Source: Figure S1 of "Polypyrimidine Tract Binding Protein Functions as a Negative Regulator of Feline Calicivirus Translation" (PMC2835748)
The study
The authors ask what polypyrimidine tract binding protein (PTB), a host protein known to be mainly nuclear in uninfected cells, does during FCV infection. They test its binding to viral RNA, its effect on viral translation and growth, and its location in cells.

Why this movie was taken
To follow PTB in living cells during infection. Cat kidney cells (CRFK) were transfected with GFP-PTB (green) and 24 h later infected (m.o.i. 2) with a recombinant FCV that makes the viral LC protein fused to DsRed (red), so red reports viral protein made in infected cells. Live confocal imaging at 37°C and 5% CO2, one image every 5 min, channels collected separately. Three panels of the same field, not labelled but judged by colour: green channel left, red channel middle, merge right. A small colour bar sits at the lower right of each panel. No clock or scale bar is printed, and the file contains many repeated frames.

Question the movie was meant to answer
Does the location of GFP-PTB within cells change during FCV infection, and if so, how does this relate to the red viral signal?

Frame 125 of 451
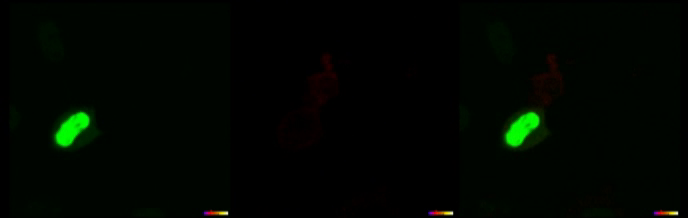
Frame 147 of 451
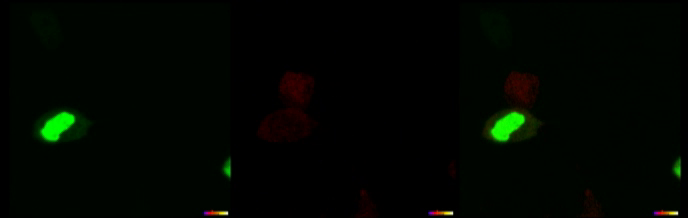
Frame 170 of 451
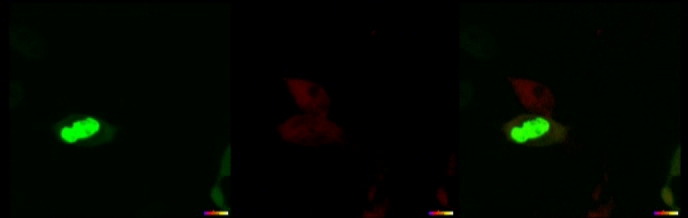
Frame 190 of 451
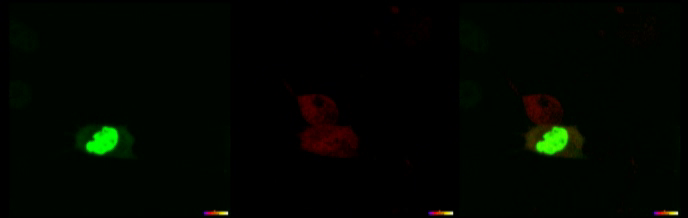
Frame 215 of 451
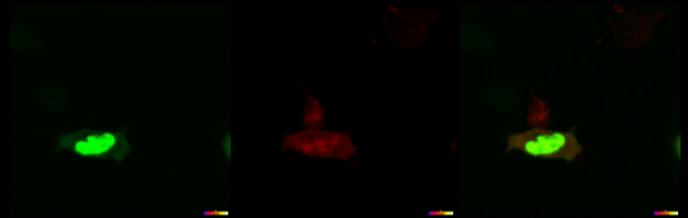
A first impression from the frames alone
PTB leaves the nucleus hours after viral protein is visible, in two stages with a holding phase between. Seen: LC-DsRed is detectable from about 112, yet GFP-PTB stays sharply nuclear through 215. Cytoplasmic PTB then becomes clear during nuclear reshaping (225-247). A compact, smooth-edged nuclear body is restored around 247-270 while the cytoplasmic level is moderate. PTB becomes strong throughout the cell only at about 283-308. Inference: one continuous export programme would more simply give a smooth rise. A first partial loss, partial resealing and a second failure would give two stages, as would a late block of import added to an early leak. Nuclear envelope rupture and repair are known in mechanically stressed cells, but the notes did not consider a rupture-and-repair sequence here. Only one cell is followed throughout, and display saturation hides small nuclear losses.

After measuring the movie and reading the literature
PTB leaks late, without a clear holding phase
In the one infected cat cell that could be followed, the host protein PTB stayed mostly in the nucleus for a nominal three and a half hours after red viral protein appeared, then leaked out without the proposed pause and resealing.

What cannot be tested comes first: the movies have no rupture, pore, caspase or export marker and no uninfected control, so any cause is inference. Viral onset can be timed in one cell only.

In that cell viral red rises from frame 113, while cytoplasmic PTB turns sharply upward at 216, a nominal 3.4 h later (1 of 1 cell). PTB had already been creeping up. The first reader's delay is therefore real.

The holding phase is not. Through 247-270 cytoplasmic PTB keeps rising in all three masks, at 24 +/- 3 units/h in the tail region that avoids both nuclear lobes, and red there does not rise in parallel. The 'restored' round nucleus is a bright lobe left since about 225; the saturated area shrinks from 348 to 200 px. Against this reading, the tail is flat for four images near 243-251, the rise slows at 270-290, and there is a step at 290-298 when shape and red also change. Fits do not separate one phase from two decisively. Clipping hides early nuclear loss.

The second movie adds two cells with an NLS reporter. Both show slow-then-fast PTB release (3 of 3 cells overall), with integrated nuclear PTB falling as non-nuclear PTB rises. In both (2 of 2) the reporter stays nuclear through the main release and visibly leaves later, near 310 and 137-142. This speaks against gross rupture, though a tetrameric, nucleolus-binding reporter cannot exclude a small one. Two results do not fit a simple picture: in the lower cell, nuclear concentration falls mostly after the cytoplasm has levelled off, and in the upper cell the nuclear/cytoplasmic ratio rebounds from 1.35 to about 1.75 as the cell shrinks.

Fast release starts near an abrupt contraction in 2 of 3 cells. The upper cell lacks one, and the S1 cell shrank by a quarter at 73-88 without fast release, so contraction is neither necessary nor sufficient. Two movies also share break frame 216, perhaps by chance, synchrony or a common disturbance.

The simplest account is one sustained escape through leakier pores or failed re-import in late infection. FCV triggers apoptosis and apoptotic cells relocate PTB, but that link is untested here.

The source paper already reports gradual, then significant, PTB release before reporter loss, and suggests pore changes or apoptosis; Figures 5-7 show endpoints only. What remains new is small.

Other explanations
1. Rupture, repair, second rupture. For: nuclear lobing at 221-231; late ratio rebound in S2 upper. Against: no plateau at 247-270, no recovery of bright area in S1, NLS reporter held in 2 of 2 S2 cells. Untested: rupture/repair markers. About 8%.
2. Import/export imbalance from viral action on pores, without cell death. For: slow rise in the earlier phase; pore cleavage known in rhinovirus; S2 upper has no contraction at onset. Against: sharp break in S1 and S2 lower. About 30%.
3. Thickness, focus, segmentation. For: rounding, ROI changes, the 290-298 step. Against for the main rise: red not rising in parallel over 247-270; S2 green rises with no cytoplasmic red. Main rise 5%; late step about 60%.
4. Genuine two-step release with a short pause (243-251) or slowing (270-290). For: those stretches and weak model choice. Against: not shared by all masks or by S2. About 12%.
5. Shared disturbance at frame 216. For: same break frame in two movies. Against: S2 upper starts to release long before (about 62-83). About 10%.

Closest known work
Nearest, opened: PMC2835748 (source) - same gradual-then-sharp PTB release before the NLS reporter is lost. Left as new: only the measured lag from red onset (1 cell), the absence of a plateau, and the timing next to contraction (2 of 3 cells).
PMC3857619 (opened, passages): TRAIL apoptosis moves PTB to the cytoplasm; no virus, no live timing.
PMC7184752 (opened, passages): nuclear-envelope and pore leakiness in apoptosis, including Bax-driven nuclear bubbles that rupture; different trigger.
PMC8955107, PMC12455940 (opened, passages): FCV LC and apoptosis, rounding, pyknotic nuclei; no PTB in passages read.
PMC3737158 (opened, passages): rhinovirus 3C cleaves nucleoporins; different virus.
PMC8310216, PMC4278868 (abstracts only): picornavirus transport disruption; PTB in JEV infection.

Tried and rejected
Otsu masks flipped class after about 271; replaced by a fixed threshold and a tail ROI. First S2 tracker lost or swapped cells and was discarded; fixed windows used. In that run the S2 upper mask took in a neighbour near 130-140, so it was redone with a tighter window. S1 nuclear/cytoplasmic ratio rejected because of clipping. Two-logistic fit degenerate. Splice at 216/217 checked with a faint neighbour. Contraction as the trigger: weakened by S2 upper and by the earlier S1 shrinkage. Searches gave no paper on a two-stage hold.

